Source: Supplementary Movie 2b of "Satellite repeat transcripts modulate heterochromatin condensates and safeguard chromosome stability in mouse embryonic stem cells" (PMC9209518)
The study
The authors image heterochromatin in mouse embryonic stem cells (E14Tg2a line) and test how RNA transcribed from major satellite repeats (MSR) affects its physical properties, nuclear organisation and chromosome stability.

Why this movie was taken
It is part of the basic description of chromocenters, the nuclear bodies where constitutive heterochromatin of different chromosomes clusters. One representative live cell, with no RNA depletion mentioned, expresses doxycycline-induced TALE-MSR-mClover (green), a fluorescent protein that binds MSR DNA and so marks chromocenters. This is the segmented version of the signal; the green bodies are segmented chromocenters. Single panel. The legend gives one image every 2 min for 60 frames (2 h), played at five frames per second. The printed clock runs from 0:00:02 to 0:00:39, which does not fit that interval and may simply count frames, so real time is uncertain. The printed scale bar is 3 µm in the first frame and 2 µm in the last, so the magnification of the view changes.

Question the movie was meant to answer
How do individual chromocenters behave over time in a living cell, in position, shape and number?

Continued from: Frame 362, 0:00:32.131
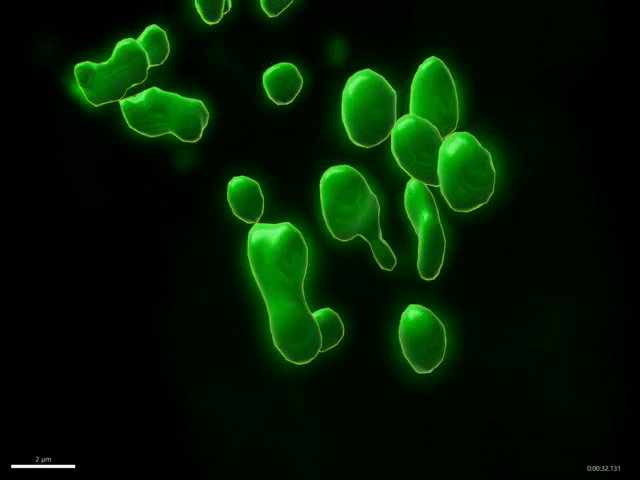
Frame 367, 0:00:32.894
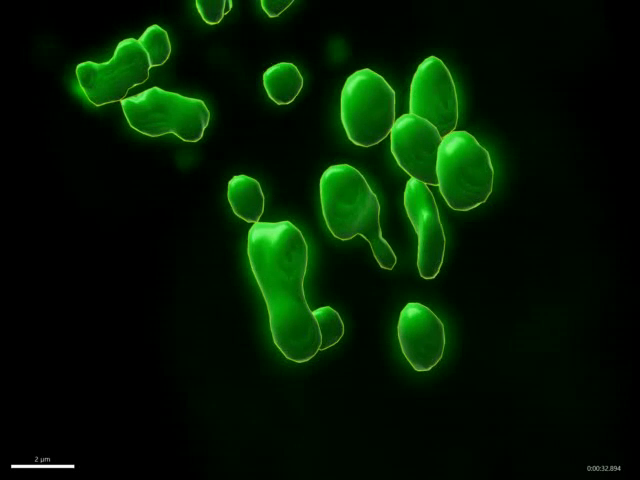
The chromocenters did not measurably change. Every outline persists, while near and far bodies shift by less than about 0.1 µm and mostly draw inward as the scale bar shortens slightly, as expected if the view is slowly pulling back and perhaps turning. The clock advances by less than one count, so this is still the same time point.

The bent chromocenter's two lobes still meet at a point, the chain's upper cluster still touches the middle one, and the tail remains pinched but joined. Without a new time point, this persistence does not show that any of these contacts is stable.

Viewpoint drift could contribute to the gradual opposing shifts I attributed to nuclear rotation, but it is too slow here to explain the abrupt steps of about 1 µm, for which nuclear or cell motion remains more likely.

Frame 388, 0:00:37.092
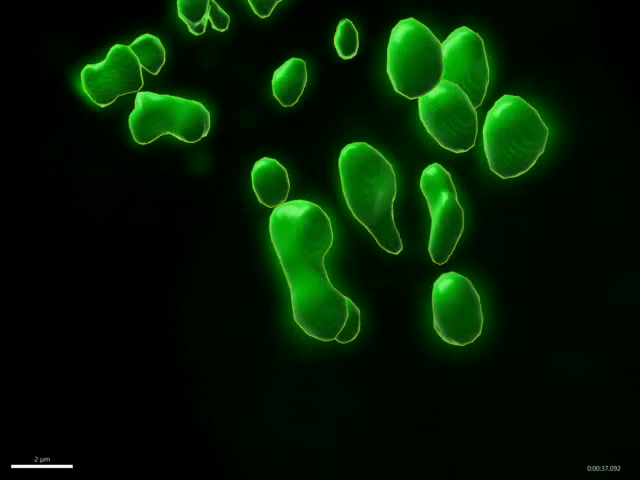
The middle and lower chromocenters now behave as one merged, elongated chromocenter. Over five steps (about 10 minutes if the clock counts images) the outline keeps a shallow waist, while in the unsegmented companion movie the signal between them stays at about 90–100% of the lower cluster's peak. The body does not clearly shorten, so it has not rounded up as a freely flowing droplet might; tethering could explain that. The chain's upper cluster, by contrast, stays detached for several steps and then only touches.

The tail and the tiny central body likewise blend into one tapering body, with the pinch gone from the first step and no clear dip in signal. This joining is weaker evidence, because the tiny body is dim and blur could fill the neck.

The bent chromocenter's two bars separate by a visible gap for about two steps, then meet again at a corner, as near neighbours in the adjoining nucleus might.

Near chromocenters jump about 1 µm one way, back, then forward again, while the small deep one moves half as far or less. Nuclear motion against its neighbour, exaggerated by the close view, probably explains this. A faint deep focus gains, loses and regains its outline around persistent haze, another threshold effect.

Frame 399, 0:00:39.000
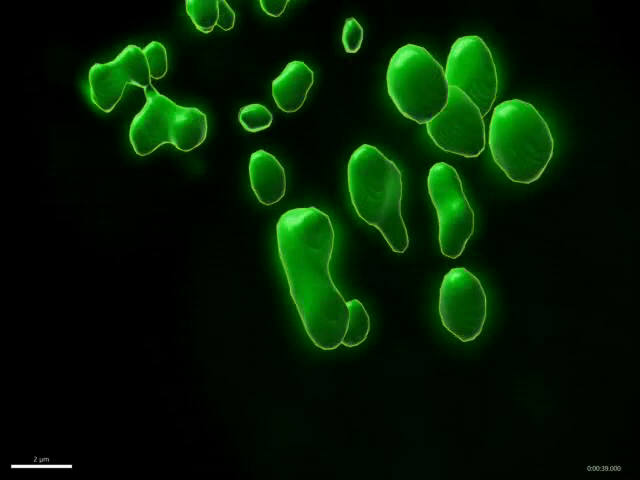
The merged pair persists: the middle and lower chromocenters stay one elongated body as their waist fills out, with almost no dip in signal between them in the unsegmented companion movie. They have now been outlined together without a break for about 38 minutes if the clock counts images. The chain's upper cluster detaches and stays apart, so its link never progressed. The tail narrows to a stalk but doesn't pinch off, so that joining survives without rounding up.

In the first of two steps the bent chromocenter's two bars part in outline; in the second, a thin thread links them. The signal in the groove does not rise as the thread appears, so it is probably segmentation of weak signal rather than a new chromatin strand.

The rod meets the isolated oval chromocenter beyond its end, then separates, while the upper large near one ends about 0.8 µm away and the chain shifts only about 0.3 µm, consistent with nuclear rocking plus local motion.

A small deep body vanishes into haze and returns, and another gains an outline where faint haze had just appeared. Both could be foci crossing threshold or entering the imaged volume, so the real number of chromocenters probably changed little apart from the merger.

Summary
The chromocenters are clusters of major satellite repeats from several chromosomes, which should tether them. TALE-MSR-mClover marks the repeat DNA, not its compaction. At clock 0:00:02 only the viewpoint turned, showing about 17 bodies; dim reporter haze outlines the nucleus, and about four of them, including the bent and small deep ones, lie beyond it, probably in a neighbouring nucleus. From 3 to 39 a new image appears once per clock unit, so 37 steps span about 74 min at the stated 2-min interval. The main group moved together, by about 0.6 µm per step on average and often back and forth; about 0.3 µm remained after removing the shared shift. Neighbours touched and parted. The chain's middle and lower chromocenters, separate at 2.7, joined weakly near 5, broke in outline near 10 and 19, rejoined from 20, and coalesced progressively from about 29 to 32, staying merged to 39. The tiny central body joined its neighbour's spur by 20 and stayed a tapering tail. Small bodies lost and regained outlines by crossing threshold or the edge of the imaged volume.

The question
The movie answers partly. In position, chromocenters keep their neighbours: the nucleus and its chromocenters shift together, and the chain's upper and middle clusters stay about 2–2.6 µm apart while seeming to touch and part. Perspective, rotation and the neighbouring nucleus explain much of the unevenness; smaller local motion remains possible. In shape, large bodies stay rounded or oval, while many necks, holes and threads come and go with small changes in weak signal. In number, one lasting coalescence is well supported: in the unsegmented companion movie, signal between the middle and lower clusters rises from about a quarter of the lower peak at 2.7, through about 35–65% at 5–28, to 90% or more from 32. I find no convincing split here. A cleavage in the study's other cell, where neck signal falls from about 70% to below 10% of the smaller lobe, shows what one looks like. Blur and projection still limit proof that chromatin mixed.

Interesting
First, neighbouring links had different fates: the middle–lower contact matured while the upper one, only 2–2.6 µm away, kept flickering and ended as weak as it began. Tether lengths or cross-linking may differ. Confidence is moderate; two-colour labelling of the chromosomes involved would test this.

Second, neither the merged pair nor the tail rounds up within the movie, the pair for about 14 min after its dip had nearly gone. Joined satellite chromatin may be elastic or tethered rather than freely liquid, in line with work in mouse fibroblasts where heterochromatin foci resemble collapsed polymer globules (PMC7163299). Confidence is low to moderate. Photobleaching half of a joined body, and repeating this after MSR RNA depletion, would help.

Third, most apparent fission and fusion here comes from a threshold. The bent chromocenter's hole and threads form between two bars already divided by a dim groove by about 16, and the chain's break at 19 occurs with almost unchanged signal. Confidence is high for these cases. Counting events from signal between clusters, within one nucleus marked by its envelope, would give safer rates.

